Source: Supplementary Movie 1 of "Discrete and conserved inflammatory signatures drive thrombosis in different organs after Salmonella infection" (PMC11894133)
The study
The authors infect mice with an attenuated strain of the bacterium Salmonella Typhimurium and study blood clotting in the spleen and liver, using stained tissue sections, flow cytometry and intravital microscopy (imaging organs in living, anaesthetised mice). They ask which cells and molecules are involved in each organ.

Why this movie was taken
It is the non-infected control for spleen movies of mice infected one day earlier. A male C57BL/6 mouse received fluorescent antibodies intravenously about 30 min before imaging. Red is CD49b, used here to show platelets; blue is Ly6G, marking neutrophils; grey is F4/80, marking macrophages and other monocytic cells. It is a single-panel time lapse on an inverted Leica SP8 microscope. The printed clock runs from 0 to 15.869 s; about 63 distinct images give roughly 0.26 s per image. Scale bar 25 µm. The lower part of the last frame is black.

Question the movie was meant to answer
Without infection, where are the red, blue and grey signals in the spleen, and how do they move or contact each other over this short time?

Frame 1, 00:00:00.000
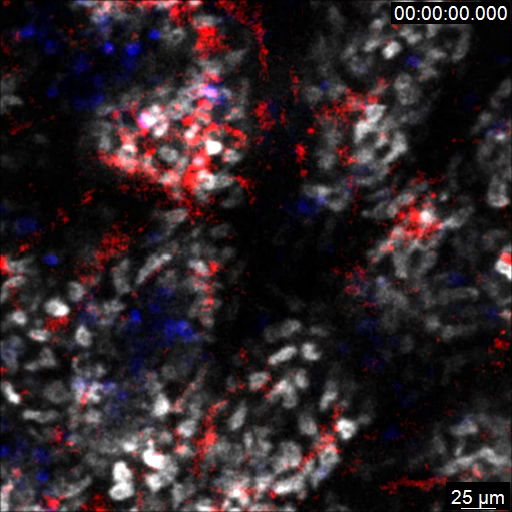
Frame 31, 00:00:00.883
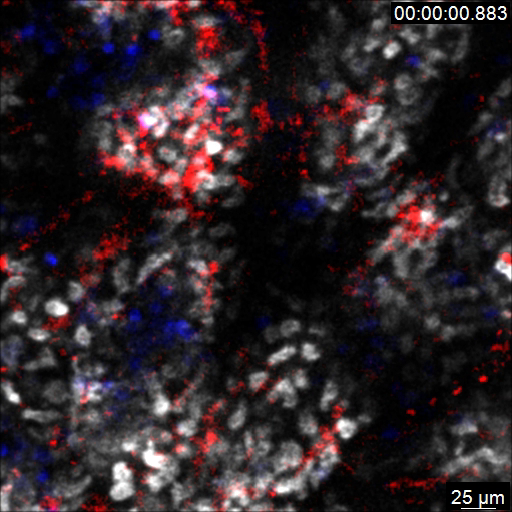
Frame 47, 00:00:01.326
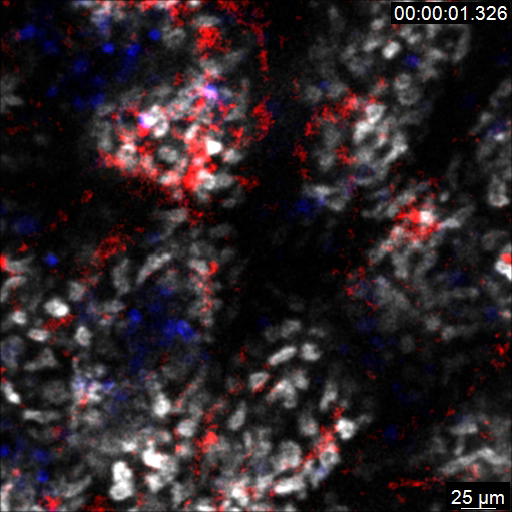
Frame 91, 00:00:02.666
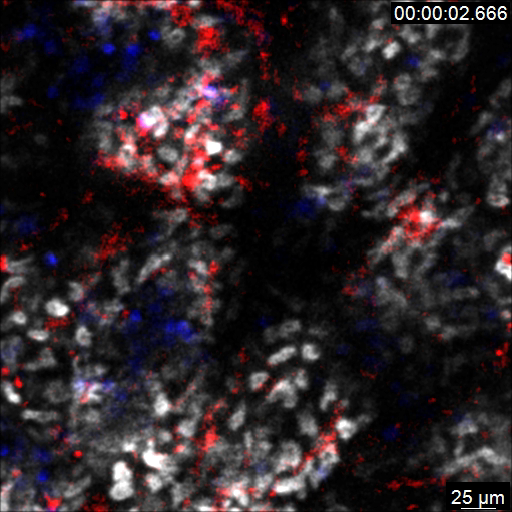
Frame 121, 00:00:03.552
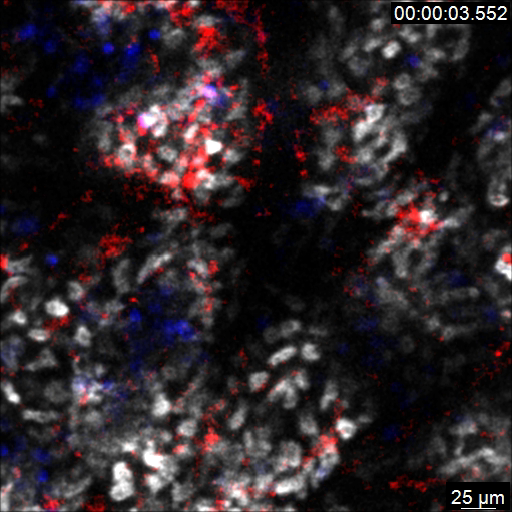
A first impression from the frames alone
One wall site stays occupied by CD49b for the whole record without growing or dimming. The frames show a CD49b patch returning to the same spot throughout. It loosens (about 12.9 and 15.6 s) and becomes compact again (9.8, 14.2, 15.9 s), while mid-channel signal is replaced from image to image. The notes report that it does not weaken, whereas most stationary CD49b does. Inference: constant brightness under conditions that dim its neighbours suggests a site where fresh platelets keep replacing old ones, such as a slow-flow pocket, a slit opening or weak tethering. In healthy tissue, such sites could be places where clots start after infection.

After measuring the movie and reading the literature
Platelet-marker patch persists at a healthy-spleen channel edge
In one uninfected mouse spleen, a roughly 15-micrometre patch of platelet-marker staining stays at the edge of a blood channel, beside a stationary neutrophil-marked cell, for all 16 seconds and does not fade as most fixed platelet-marker signal does; whether its platelets are replaced cannot be told.

The test that would show platelet turnover, bleach recovery or tracked arrivals, cannot be run on this movie, and the substitutes do not support turnover. What stands is simpler: in one uninfected spleen, one patch of platelet-marker staining stays at a channel border in 37 of 37 images over 16 s and does not fade.

The persistence is not an artefact. Drift is below half a pixel, saturation is slight, and mid-channel spots of the same size match even its dimmest moment in at most 6% of images. CD49b across the field falls about 40% while the other labels hold. All 11 frozen comparison spots fall, to a median of two thirds, while the patch ends at 1.22. It is extreme rather than unique: third of 77 spots for trend.

The reader's wording needs changing. The patch dips at 4.4-7.1 s and peaks near 10 s; at 12.9 s it is large and bright, not loosened. Its centre rises 38%, but the gain shrinks to 9% over a wider disc while the surrounding ring falls by up to 48%. Signal gathering inward explains much of the rise. A level total against fading neighbours still leaves room for newcomers, if bleaching is uniform, which is not shown.

Other evidence for exchange is weak. Fine pattern declines somewhat more than in most frozen spots, but once brightness is normalised it changes no more than one frozen spot, and upstream signal does not predict gains.

The reader missed that the patch curves against a stationary Ly6G+ cell. It is tempting to say that a neutrophil holds it. Yet only 12 of 74 stationary Ly6G+ spots have a persistent patch nearby, only 3 have a rising one, and persistent CD49b is no nearer to Ly6G than chance. The contact is seen; the cause is untested. So are a wall site, a slit, slow flow and a role in clot initiation. A single NK cell is less likely but not excluded.

Replication is poor where it matters: 1 of 111 spots in uninfected spleen labelled for GPIb and 0 of 20 in uninfected liver meet the rule. Infected-spleen movies have many, but sample too slowly and do not fade. The paper prints this field in Fig. 2E and does not mention the site.

PMC3176312, with the same antibody in liver, found baseline neutrophil contacts without aggregates and, after LPS, aggregates that expand and slough off. Baseline platelet association with splenic macrophages is published. One lasting patch in uninfected spleen is a modest new case.

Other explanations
1. RETENTION BY WALL OR SLIT, Ly6G contact incidental; about 0.45. For: no field-wide Ly6G association. Against: the bright lobe abuts the only clear Ly6G spot on that border. No endothelial label, so wall is not shown.

2. SAME PLATELETS THROUGHOUT, packing inward or moving slightly into focus; about 0.5 as sufficient on its own (this overlaps with rival 1 and with the Ly6G reading). For: centre +38% while the 14-18 px ring falls 48%; tail 105 to 88 as core goes 141 to 157-196. Against: the 20 px total stays level while frozen spots lose a third. Local grey trend is +0.01 and the Ly6G neighbour stays near 30, so tissue focus is stable.

3. ONE CD49b+ NK OR OTHER CELL; about 0.15. For: CD49b marks NK cells, as a reviewer noted. Against: 15 µm, granular, changing outline; NK staining with this clone is fainter than platelets.

4. CHANCE PASSERS-BY, DRIFT, SATURATION OR REPEATED FRAMES; under 0.03.

5. SELECTION of an upper-tail spot: partly true, 3rd of 77. It does not remove the persistence.

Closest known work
PMC3176312 (opened), nearest: PE anti-CD49b HMα2 intravital imaging of liver. In untreated mice platelets briefly touch the wall or neutrophils and almost never remain; the few neutrophil-platelet contacts do not form aggregates. After LPS, aggregates on adherent neutrophils continually expand and slough off. Same: label and a platelet cluster beside a fixed neutrophil. Left as new: one such patch in uninfected spleen lasting at least 16 s, below that paper's 30 s definition of adherent.

PMC10694434 (opened): platelets associate with splenic F4/80+ and CD169+ macrophages and dendritic cells in naive mice, by flow cytometry. Baseline retention in spleen is thus known; no dynamics.

PMC8976409 (review, opened): touch-and-go GPIb-VWF contacts with Kupffer cells at baseline; liver, transient.

PMC6927931 (opened): rat spleen, LPS, large aggregates in fixed tissue.

PMC9755845 (opened): healthy-spleen intravital imaging, neutrophils inside vessels; no platelet passage found.

PMC8089477 (opened): splenic neutrophils; no match for platelet terms.

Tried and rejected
- Saturation hiding bleaching: rejected.
- Drift or breathing: rejected; residual against whole-field grey r = -0.03.
- Random passers-by: rejected.
- Ly6G as a general holder of persistent CD49b: not supported; p = 0.72; 12 of 74 Ly6G spots with persistent red, 3 of 74 with a rising one.
- Arrivals from upstream: no link.
- Faster internal pattern change than a frozen spot: none after normalising (1.39 against 1.38).
- Packing: supported in part; gain shrinks from +38% to +9% as the disc widens.
- Periodic refill: strongest residual period 18 images, only two cycles.
- Uniform bleaching: trends range +0.30 to -1.47 and slower movies lack overall red loss, so bleaching as the cause of the fall is unproven.

